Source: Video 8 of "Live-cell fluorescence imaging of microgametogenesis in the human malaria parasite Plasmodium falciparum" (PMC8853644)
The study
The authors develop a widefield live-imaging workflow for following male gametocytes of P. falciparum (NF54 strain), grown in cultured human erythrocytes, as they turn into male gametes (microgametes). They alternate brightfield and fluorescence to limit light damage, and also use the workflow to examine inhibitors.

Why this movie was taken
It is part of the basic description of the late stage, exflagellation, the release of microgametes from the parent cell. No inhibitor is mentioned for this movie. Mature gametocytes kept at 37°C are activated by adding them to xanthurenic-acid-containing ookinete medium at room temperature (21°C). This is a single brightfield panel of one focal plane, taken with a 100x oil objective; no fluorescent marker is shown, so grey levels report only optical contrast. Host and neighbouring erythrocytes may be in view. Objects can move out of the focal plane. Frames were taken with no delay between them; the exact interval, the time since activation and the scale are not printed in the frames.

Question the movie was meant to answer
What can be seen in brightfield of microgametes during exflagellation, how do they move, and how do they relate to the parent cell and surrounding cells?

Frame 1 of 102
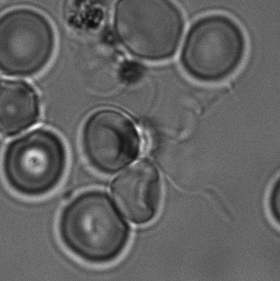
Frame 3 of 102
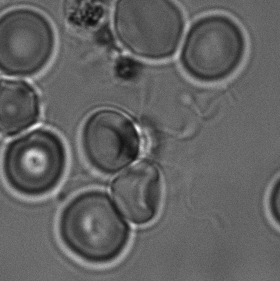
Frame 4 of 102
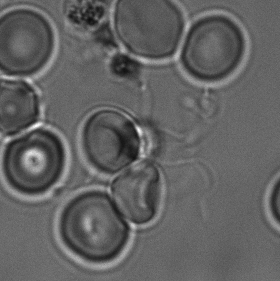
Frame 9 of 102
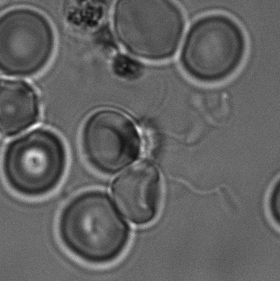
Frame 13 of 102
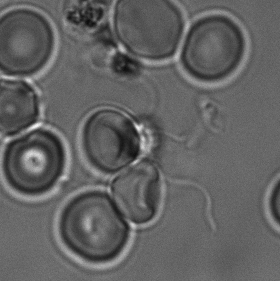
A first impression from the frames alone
A dark body moves in one direction onto or under an erythrocyte during nearby exflagellation. Seen: the body starts in open medium below the upper erythrocyte. It moves against the rim by about frames 49-58, crosses the margin around frames 81-83, and lies wholly within that cell's image by frames 96-102. It changes from compact and granular to broad and smeared, while light patches appear inside the erythrocyte's image. The erythrocyte's position does not change visibly. The movement looks mostly one-way, unlike Brownian jostling about a fixed point. The upright gamete often sweeps beneath the body, but the margin crossing comes when that gamete is short or out of focus. Inference: possible causes are cumulative nudging, beat-driven flow, pulling by a gamete out of the plane, adhesive spreading on the red cell, or the body belonging to a second activated parasite with its own axonemes. The background explains none of these.

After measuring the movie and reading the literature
Dark debris tucks against a nearby blood cell
In one movie, while malaria male gametes thrash nearby, a small patch of dark material touching a red blood cell shifts about 2.5 micrometres in a few jumps and a final slide until it overlaps that cell; the cause is not shown, and loosely stuck debris rolling over or under the cell is the simplest guess.

The sighting is real, but it is one event in one movie and its cause is unproven. In about 7 s of brightfield, while a P. falciparum parasite sheds male gametes, a dark body about 2.5 um across starts touching the halo of an erythrocyte and ends overlapping its image. Its centroid moves about 2.5 um, in 9 of 9 tracking settings. Fixed regions show it without tracking: below the rim grey level rises from 47 to 99 and inside it falls from 88 to 50, while a control cell stays at 102-103. The rim stays within 1 px and the neighbouring cell keeps its sharpness while the body blurs, so drift or refocusing cannot explain it. A second small dark body on the same rim shows the same change.

The motion is not simply one-way. Only 60 of 101 steps point inward, and 23 of 44 in frames 4-48; net displacement against random directions gives p = 0.058. It jumps inward at 48->49 and 82->83, the second partly reversed, and only in frames 84-102 does it slide steadily, with 14 of 18 steps inward. Gametes are continuous across 82->83, so that is no cut.

Did the gametes push it? The test says this is not shown. With the body excluded, nearby gamete activity does not predict inward steps (rho -0.01, p = 0.53) and only marginally tracks speed (0.19, p = 0.054), although the measure does rise when a gamete is visibly there. My earlier weak link (rho 0.23) did not survive. A gamete lies alongside at the 48->49 jump, but none is seen at the larger jump or in the slide.

I infer that loosely held debris or a parasite remnant rolled or tilted over or under the cell. Free diffusion could give the net distance (my Stokes estimate, 2.2 um), but not easily the 0.84 um jump or the slide. Pulling by an unseen attached gamete is possible and untested. One focal plane cannot separate over from under, and nothing suggests entry.

The crossing repeats in 0 of 3 other movies. In S7 a free dark body wanders to an erythrocyte's rim without sweeping gametes, so reaching a red cell looks ordinary; S9's similar change follows focus. The source passages read do not mention it, and Fig 3A stops before the crossing. Gamete adhesion to erythrocytes is already reported there. This is minor.

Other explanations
1. Pure Brownian motion of loose debris, about 15%. For: my Stokes estimate for a free 2.5 um sphere over 7 s is about 2.2 um rms in 2D (no wall correction); p = 0.058 for net displacement; S7 debris wanders widely; MSD exponents are 1.05 and 0.87 in frames 4-48 and 49-82. Against: the 0.84 um step is about four times the expected 0.21 um rms, and the last slide has exponent 1.66.
2. Pull by an attached gamete or axoneme out of the plane, or by a second activated parasite, about 12%. For: the final slide (14 of 18 steps inward) with no in-plane contact visible, and both bodies moving in together. Against: the clearer filaments near the body lead to the main parent; none is seen leaving the body. Not testable in one plane.
3. Adhesive spreading or wrapping on the red cell, about 10%. For: late rim-hugging slide. Against: rim not visibly deformed. No membrane label.
4. Stage drift, whole-field focus shift or splice, under 3%: rejected.
5. Entry into the erythrocyte, under 2%: overlap in one plane cannot show it and no rim break is seen.

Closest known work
Nearest opened: PMC8853644 (source, opened). Same: P. falciparum microgametes adhere to neighbouring erythrocytes, same setting. Differs: gametes, not dark material. What is left as new is only this single instance of debris moving to overlap a red cell.
PMC4835847 (opened, passages): red cells as barriers, and possible adhesion of microgametes to sialic acid. Differs: no debris movement.
PMC11246575 (opened, passages): P. berghei gametes stay adhered to residual bodies. Differs: no movement onto a red cell; relevant only if the dark material is such a remnant, which is untested.
Templeton et al. 1998, J Exp Med: seen only as a reference in the last two; not found in the open collection and not read.

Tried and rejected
Whole-field drift, focus change, splice: rejected. Gamete contact as driver: first proxy gave rho 0.23 for inward steps and 0.06/0.01 for speed; the body-excluding proxy gave -0.01 and 0.19, so no support. Coupling to the granular cluster: step correlations -0.06 and 0.14, but that tracker was clipped by the frame edge, so not a valid negative. Template tracker for the body partly locked onto the rim; centroid and fixed-region grey levels used instead. S9 as a repeat: rejected, follows whole-field focus.

